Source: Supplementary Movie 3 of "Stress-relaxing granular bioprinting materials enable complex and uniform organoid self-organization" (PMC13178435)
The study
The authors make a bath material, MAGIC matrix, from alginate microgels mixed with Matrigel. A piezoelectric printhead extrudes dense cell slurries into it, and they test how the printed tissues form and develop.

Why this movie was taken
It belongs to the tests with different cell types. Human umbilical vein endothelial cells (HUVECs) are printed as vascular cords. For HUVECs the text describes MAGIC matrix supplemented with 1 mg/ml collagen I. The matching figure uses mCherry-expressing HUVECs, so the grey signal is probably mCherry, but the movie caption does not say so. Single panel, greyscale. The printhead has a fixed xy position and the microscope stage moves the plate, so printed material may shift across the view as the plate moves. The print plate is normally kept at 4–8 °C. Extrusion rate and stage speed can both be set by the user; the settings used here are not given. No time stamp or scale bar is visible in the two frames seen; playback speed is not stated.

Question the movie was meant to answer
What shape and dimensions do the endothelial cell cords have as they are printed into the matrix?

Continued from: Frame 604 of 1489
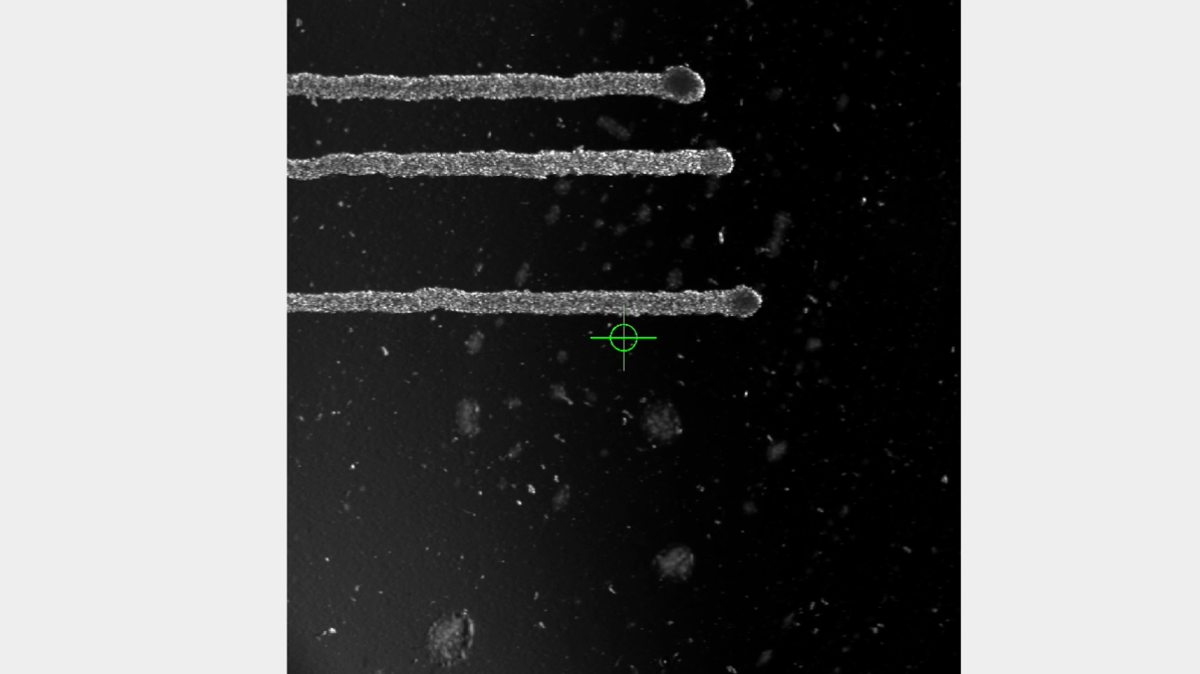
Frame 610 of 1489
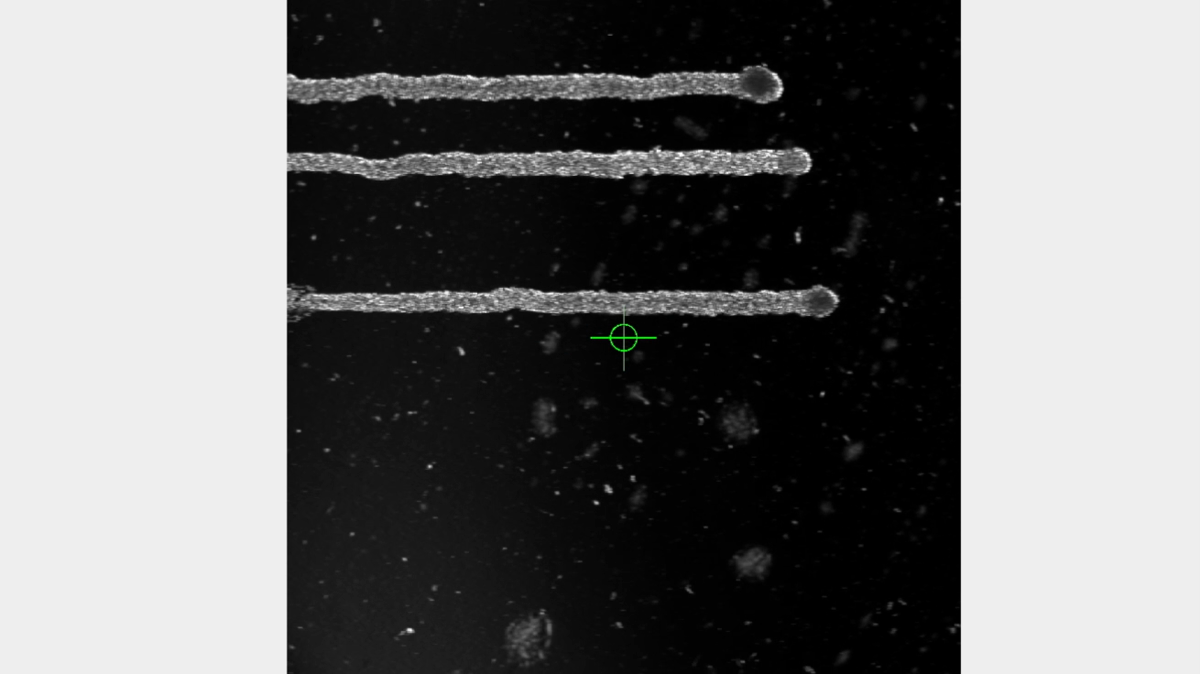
The plate carries the endothelial cords on at high speed, by more than three cord widths, and the cells stay locked in the matrix throughout. Cords, clumps and specks move together, and the grain is strongly streaked along the direction of travel, which is motion blur rather than cell elongation. The third cord's bend stays the same distance from its bulb, so moving the plate quickly causes no visible stretching or slip.

The edge of a broader, frayed patch enters view beyond that cord's narrow early stretch, probably the sparse, streaky start seen when printing began. Its persistence would mean that loosely delivered cells have neither been drawn into the cord nor dispersed. The two ends would then record different flow states: lagging, uneven delivery at the start and residual outflow under a stationary nozzle at the end.

The background glow fades while the cords stay bright and the bulb centres dark, so neither feature depends simply on that glow.

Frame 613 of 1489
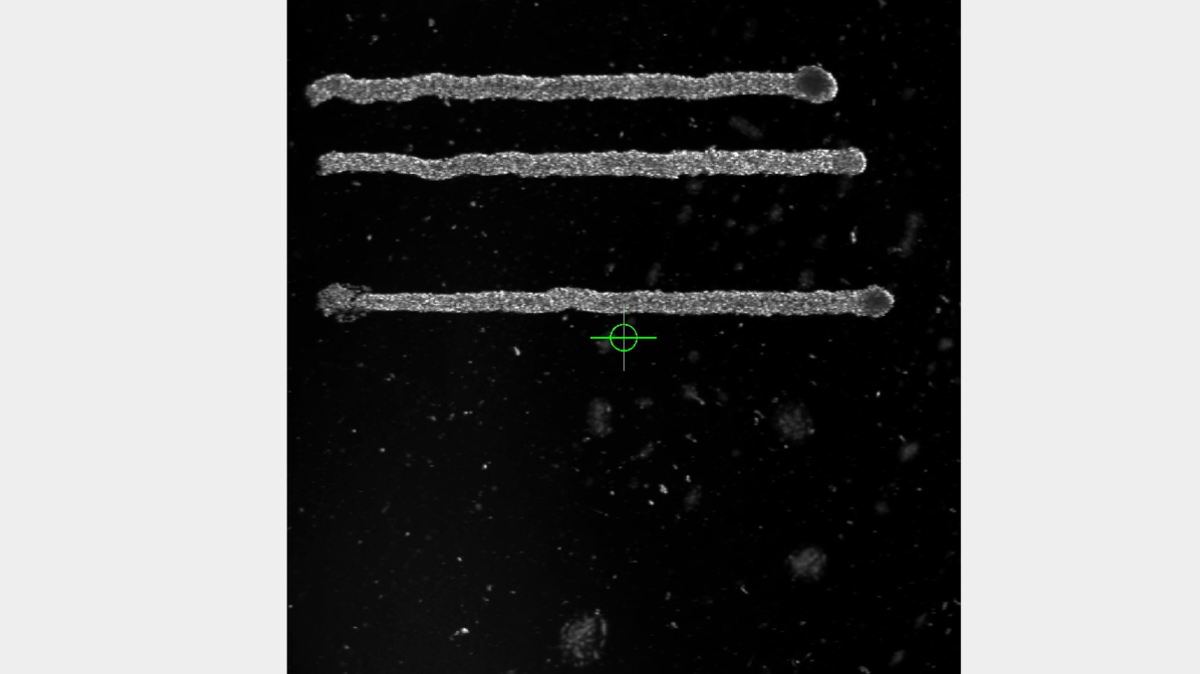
The plate carries the endothelial cords a further two cord widths or so without stopping, bringing all three into view from end to end. The grain is still streaked by this motion. Each cord is roughly 23 to 26 times as long as it is wide, continuous, and free of visible necks or beads, so the matrix has supported thin, unbroken columns of cells.

The starts differ more than the shafts. The first two cords begin abruptly, slightly kinked or tapered and without a bulb, whereas the third begins with a loose, frayed patch leading into its narrow stretch. This confirms that its sparse first deposit has persisted. The first cord is nearly full width from its start, but the second and third begin about a quarter narrower and widen along the way, so flow probably caught up with plate motion soonest in the first, although I did not see the first two printed. The third is also slightly the longest, which points to differences in plate travel or flow timing rather than cell contraction, since no cord visibly shortens.

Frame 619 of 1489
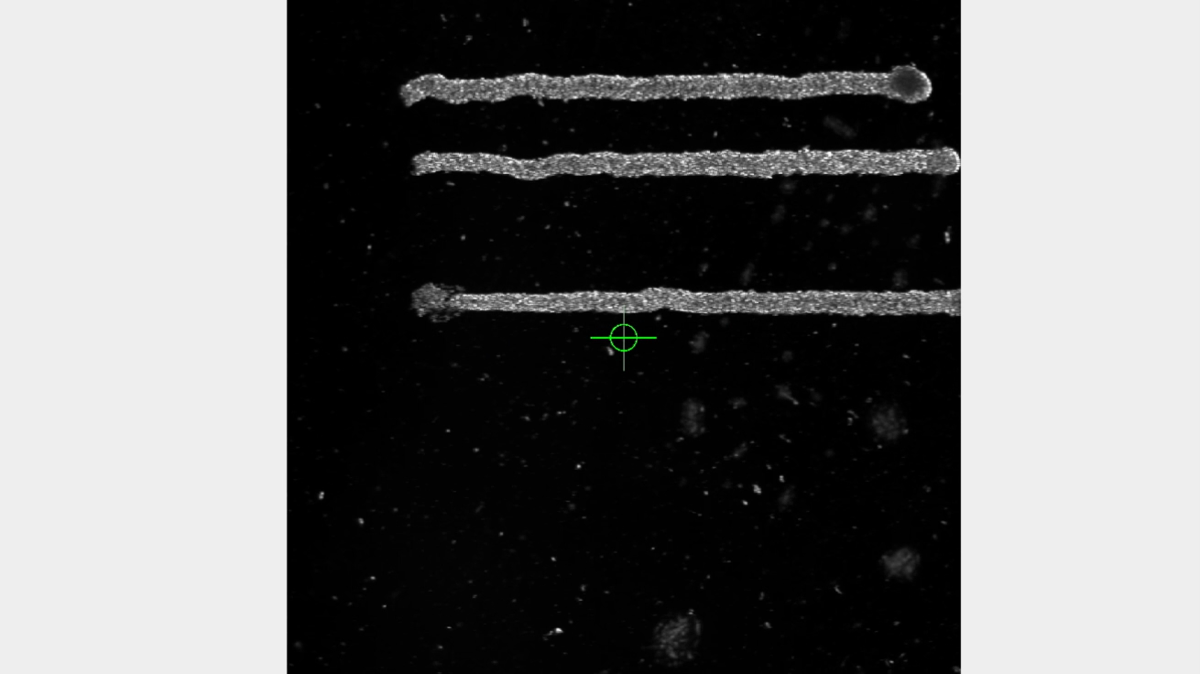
The matrix keeps the endothelial cords locked in place as the plate carries them about four cord widths farther toward their bulbed ends, still in one continuous fast move. All three cords, the faint clumps and the specks shift by the same amount. The grain remains streaked lengthwise, which is motion blur rather than cell elongation.

The third cord's bend stays the same distance from its frayed start, so fast transport has neither stretched the cell column nor slid it through the bath. The loose starting patch also keeps its outline, although it looks duller and less grainy now, probably because of lighting or blur rather than cell loss.

Matrix newly in view beyond the cords' starts holds only scattered specks. No trail of cells leads up to any cord, so deposition apparently began locally, even where early flow was uneven. The first bulb's dark centre and bright rim persist, giving no new evidence of a lumen.

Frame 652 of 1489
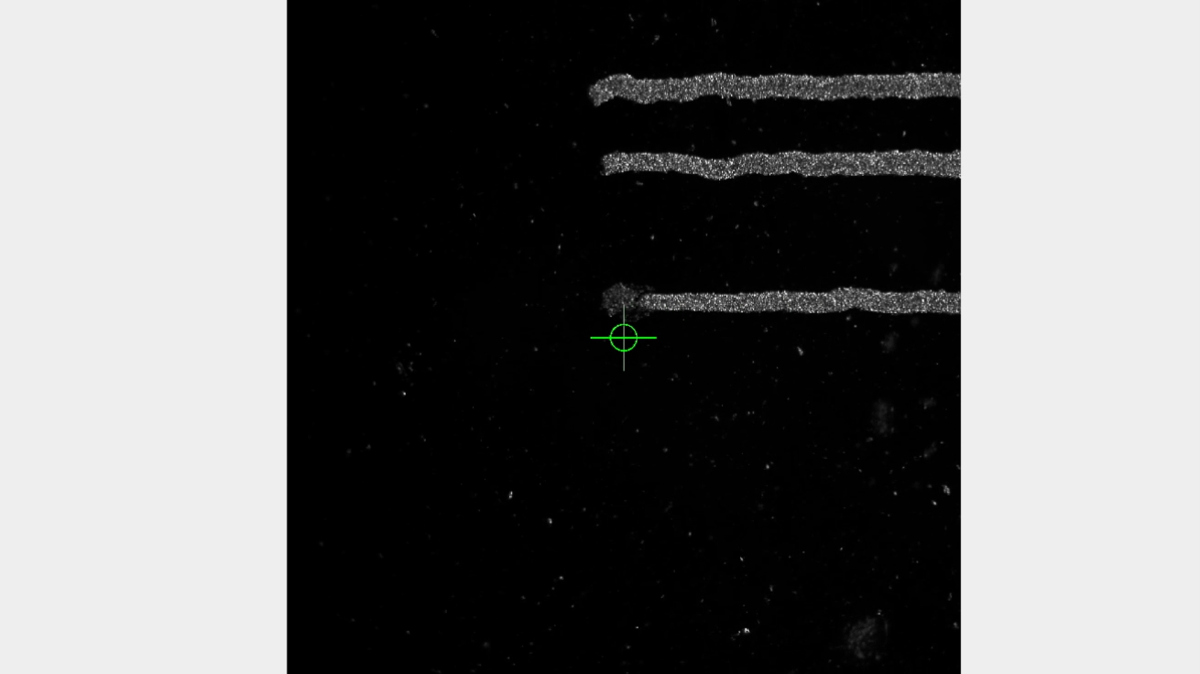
The endothelial cords stay locked in the matrix as the plate carries them farther toward their bulbed ends, now at an uneven, slowing pace, taking all the bulbs out of view. Spacing between the cords is unchanged, and each wavy stretch, including the third cord's bend, keeps its distance from its start. Repeated slowdowns and speed-ups have therefore neither stretched the cell columns nor dragged them through the bath.

The cords dim, brighten and dim again together with the specks, in step with plate speed: brighter while it moves fast, dimmer as it slows. This reflects imaging rather than cell death or loss of mCherry. Throughout, the third cord's frayed start stays fainter than its shaft, which fits loosely delivered cells, though depth could contribute.

The newly exposed matrix holds only sparse specks, with no cell trail and no nozzle. The plate may be moving to fresh matrix or simply surveying the print.

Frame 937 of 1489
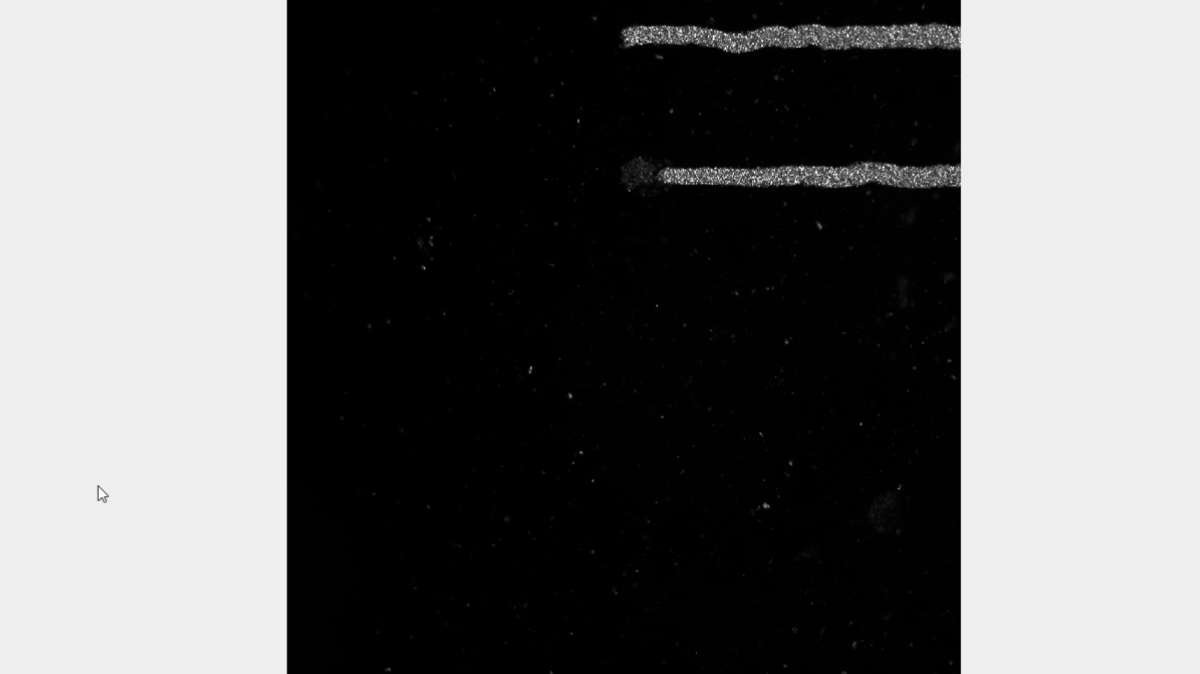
The endothelial cords stay locked in place while the plate sets up the site for what is probably a fourth. The plate first finishes its lengthwise move, then steps sideways, carrying the first cord out of view, and stops for the rest of the interval. The on-screen target now marks empty matrix level with the other cords' starts. This favours preparing fresh matrix over surveying, as I left open, although no nozzle or new cells are visible yet.

The sideways step loads the cell columns across their weak axis, yet the remaining cords keep their spacing and bends, and the specks move with them. Through the long hold no cord shortens, beads or spreads, as expected if cold keeps adhesion and contraction slow; the temperature is not shown.

At the end the cord grains brighten while the frayed start and faint clumps dim. That suggests a shift in focus or lighting, with the loose start probably at a different depth, rather than cell loss.

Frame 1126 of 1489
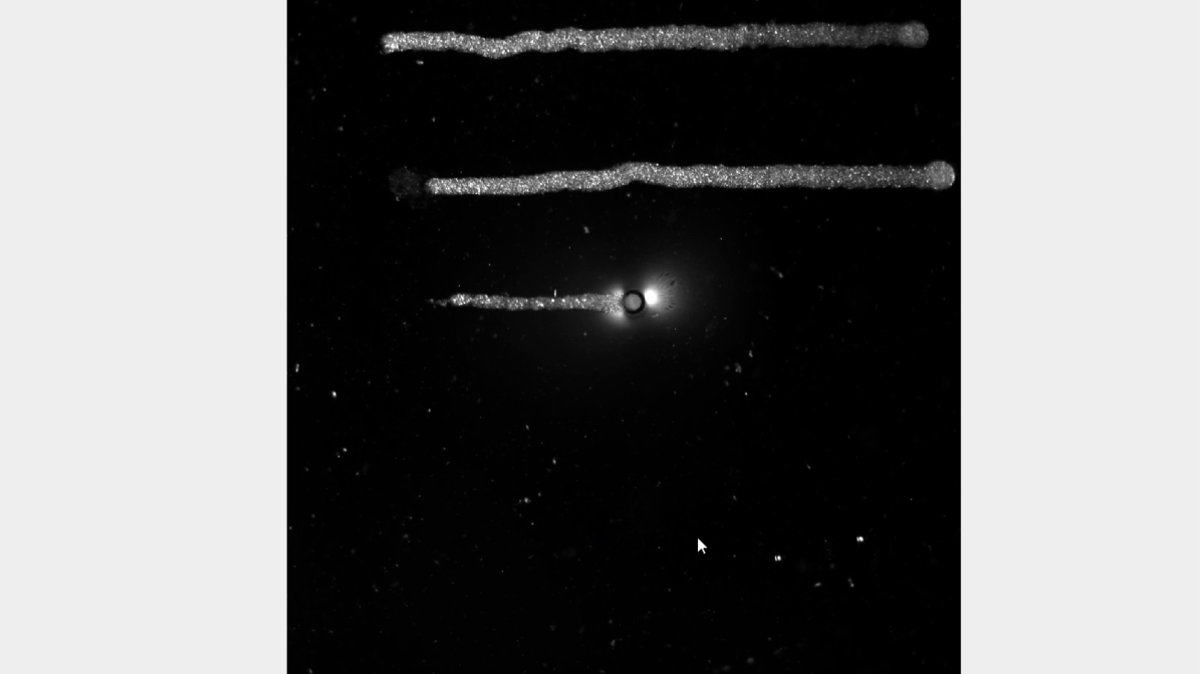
A fourth endothelial cord is now being printed, confirming that the plate was preparing fresh matrix. The loaded nozzle first settles at the empty site, then trails HUVEC slurry as the plate moves. The cord begins as a thin, ragged point somewhat short of where the nozzle first stood, then thickens toward the tip but stays narrower than the older cords. The start again suggests that flow lags behind plate motion. The plate also moves about one and a half times as fast as for the third cord, if playback is even, which would itself thin the cord. Bright patches flicker around the outer wall and settle on the leading side, as in the previous print; they are probably light scattered at the tip, not lost cells.

The bath gives more than I said. As that glow appears, the third cord's early stretch, with its frayed patch, tilts toward the new track by nearly half a cord width and lags by about a third of one in the nozzle's direction of travel; the more distant second cord tilts less. Specks on the other side of the track also move toward it, so matrix is drawn in from both sides, carrying the neighbouring cells passively. The tilt has not recovered as the nozzle moves on, so yielding is possible, though elastic strain could still release later.

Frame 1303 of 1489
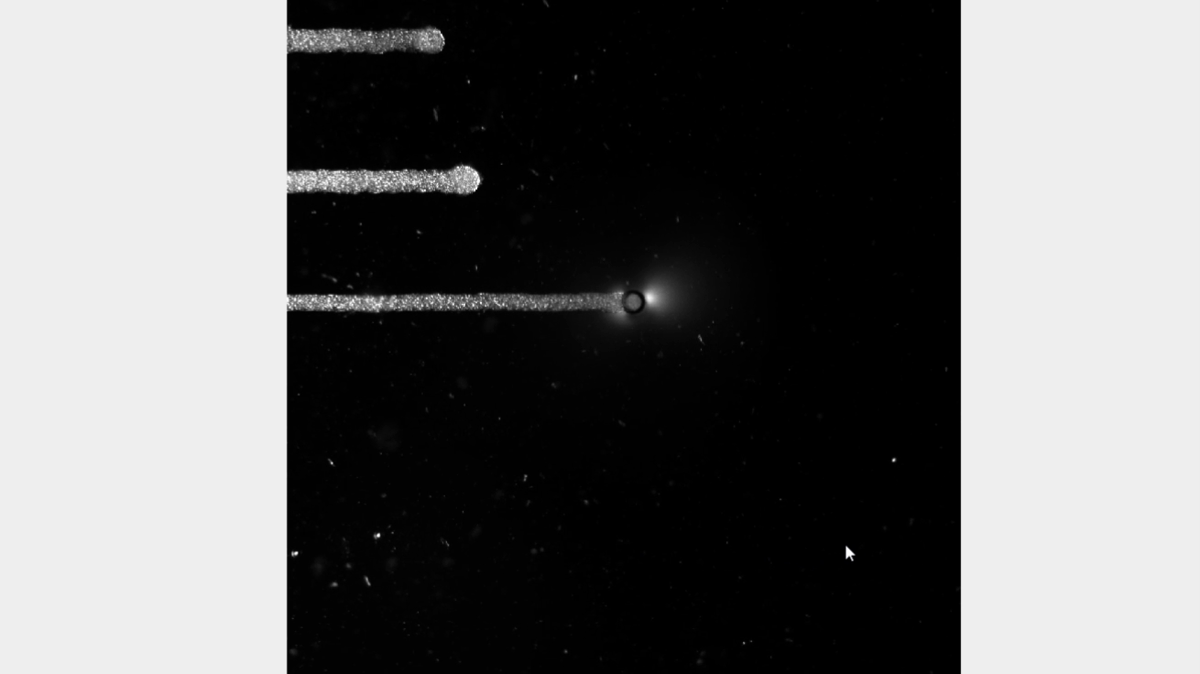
The HUVEC slurry has reached steady delivery. The fourth cord lengthens at the plate's nearly constant pace as a straight, even column slightly narrower than the bore. It thickened from its ragged start and then levelled off, thinner than the older cords. The plate is moving about one and a half times as fast as during the third cord, if playback is even. Where slurry flow is unchanged, filament cross-section should fall in proportion to speed (PMC12606205), giving about four fifths of the width; the fourth cord is a little thinner than that, at about three quarters of the third's late width. Faster travel therefore probably explains most of the thinning, with slightly lower flow possible. The bright patch beside the tip shrinks with no change in cord width, so it is not cells lost from the cord.

The third cord levels out because its bulbed end is drawn toward the new track as the nozzle nears. That bulb also lags the plate, by a little under half a cord width relative to the second cord's bulb. This fits drag through the jammed microgels fading with distance, with no clear elastic recovery.

The third bulb's centre is now grainy and bright, strengthening the case for packed cells over a lumen.

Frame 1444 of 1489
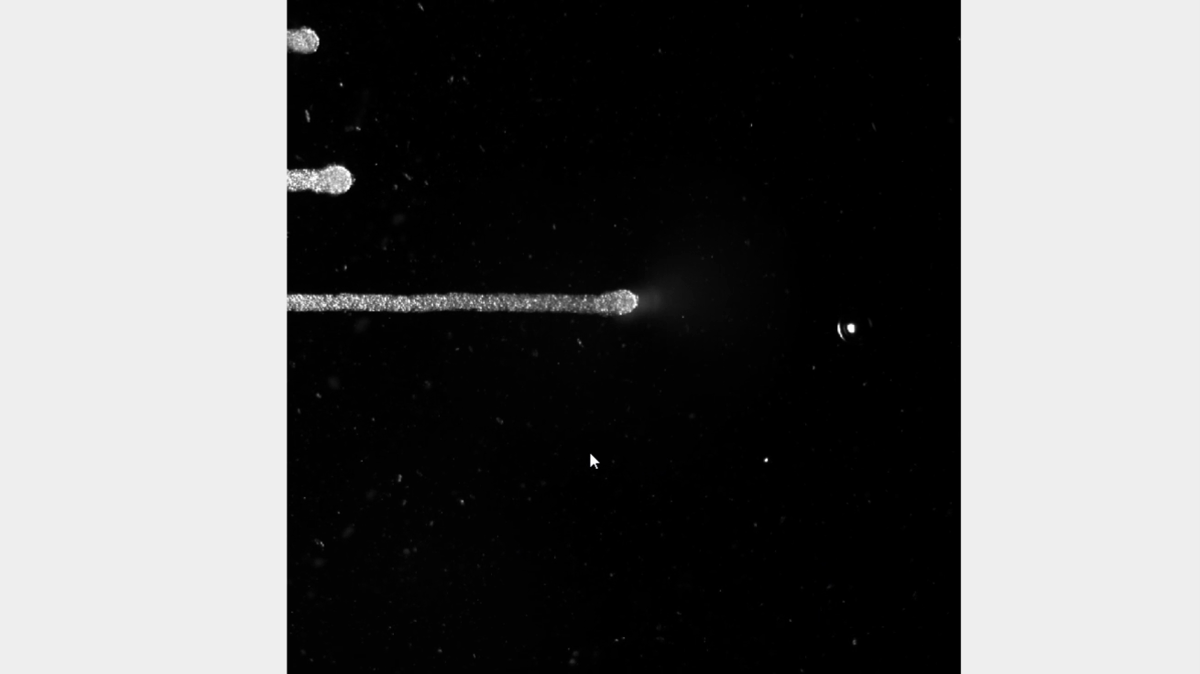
The HUVEC slurry has stopped feeding the fourth cord, which now ends in a small bulb where the nozzle stood. The plate moved on, then stopped partway through the interval. As with the third cord, cells then kept oozing out and spread over the tip's rim for about 50 frames, building the bulb in view; the tip next shifted in height, the plate stepped by over half a shaft width, and the nozzle left. The bulb is nearly half as wide again as its shaft, though smaller overall than the third cord's.

Plate travel during printing lasted about as many frames as for the third cord but covered about one and a half times the distance. The fourth cord is therefore close to fifty times as long as it is wide: a similar delivery of cells was probably drawn out into a longer, thinner column.

The cells are not pulled out with the nozzle: the matrix keeps the shaft straight and continuous, with a densely grainy bulb and no dark centre resembling a lumen. The faint glow beyond it is probably light at the retreating tip.

The third cord's bulb had lagged most as the nozzle passed, and it eased partly back once the plate stopped. Specks near the withdrawal site also start to spring outward as the tip leaves. The microgels therefore store some elastic strain, although most of the bulb's displacement remains.

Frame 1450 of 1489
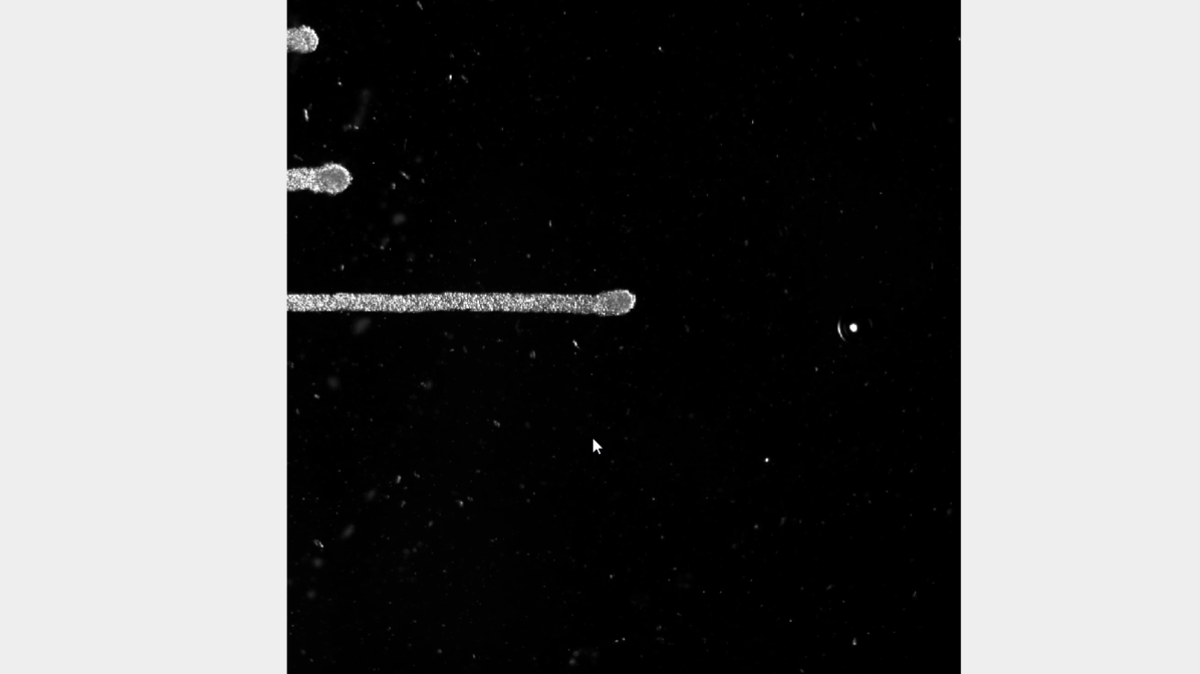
The endothelial slurry now rests without the nozzle. The glow beyond the fourth cord has vanished, and the cord keeps its even shaft and small bulb, with no trailing thread or collapse. The matrix is therefore supporting the cells by itself, as it did after the third cord.

The surrounding matrix is springing back. Specks and the cord's end shift away from the withdrawal site by up to about a quarter of a shaft width, and the motion fades to about a quarter of that near the field's edges. A magnification change would displace distant specks more, so this is elastic recoil of the jammed microgels, although refocusing may contribute. Because more than half of the third bulb's displacement remains, yielding probably also played a part.

The third and fourth bulbs regain duller centres and brighter rims as grain sharpens along the shaft. The third bulb's centre was bright shortly before, and such quick reversal fits a change of focus or lighting on packed cells, not lumen formation.

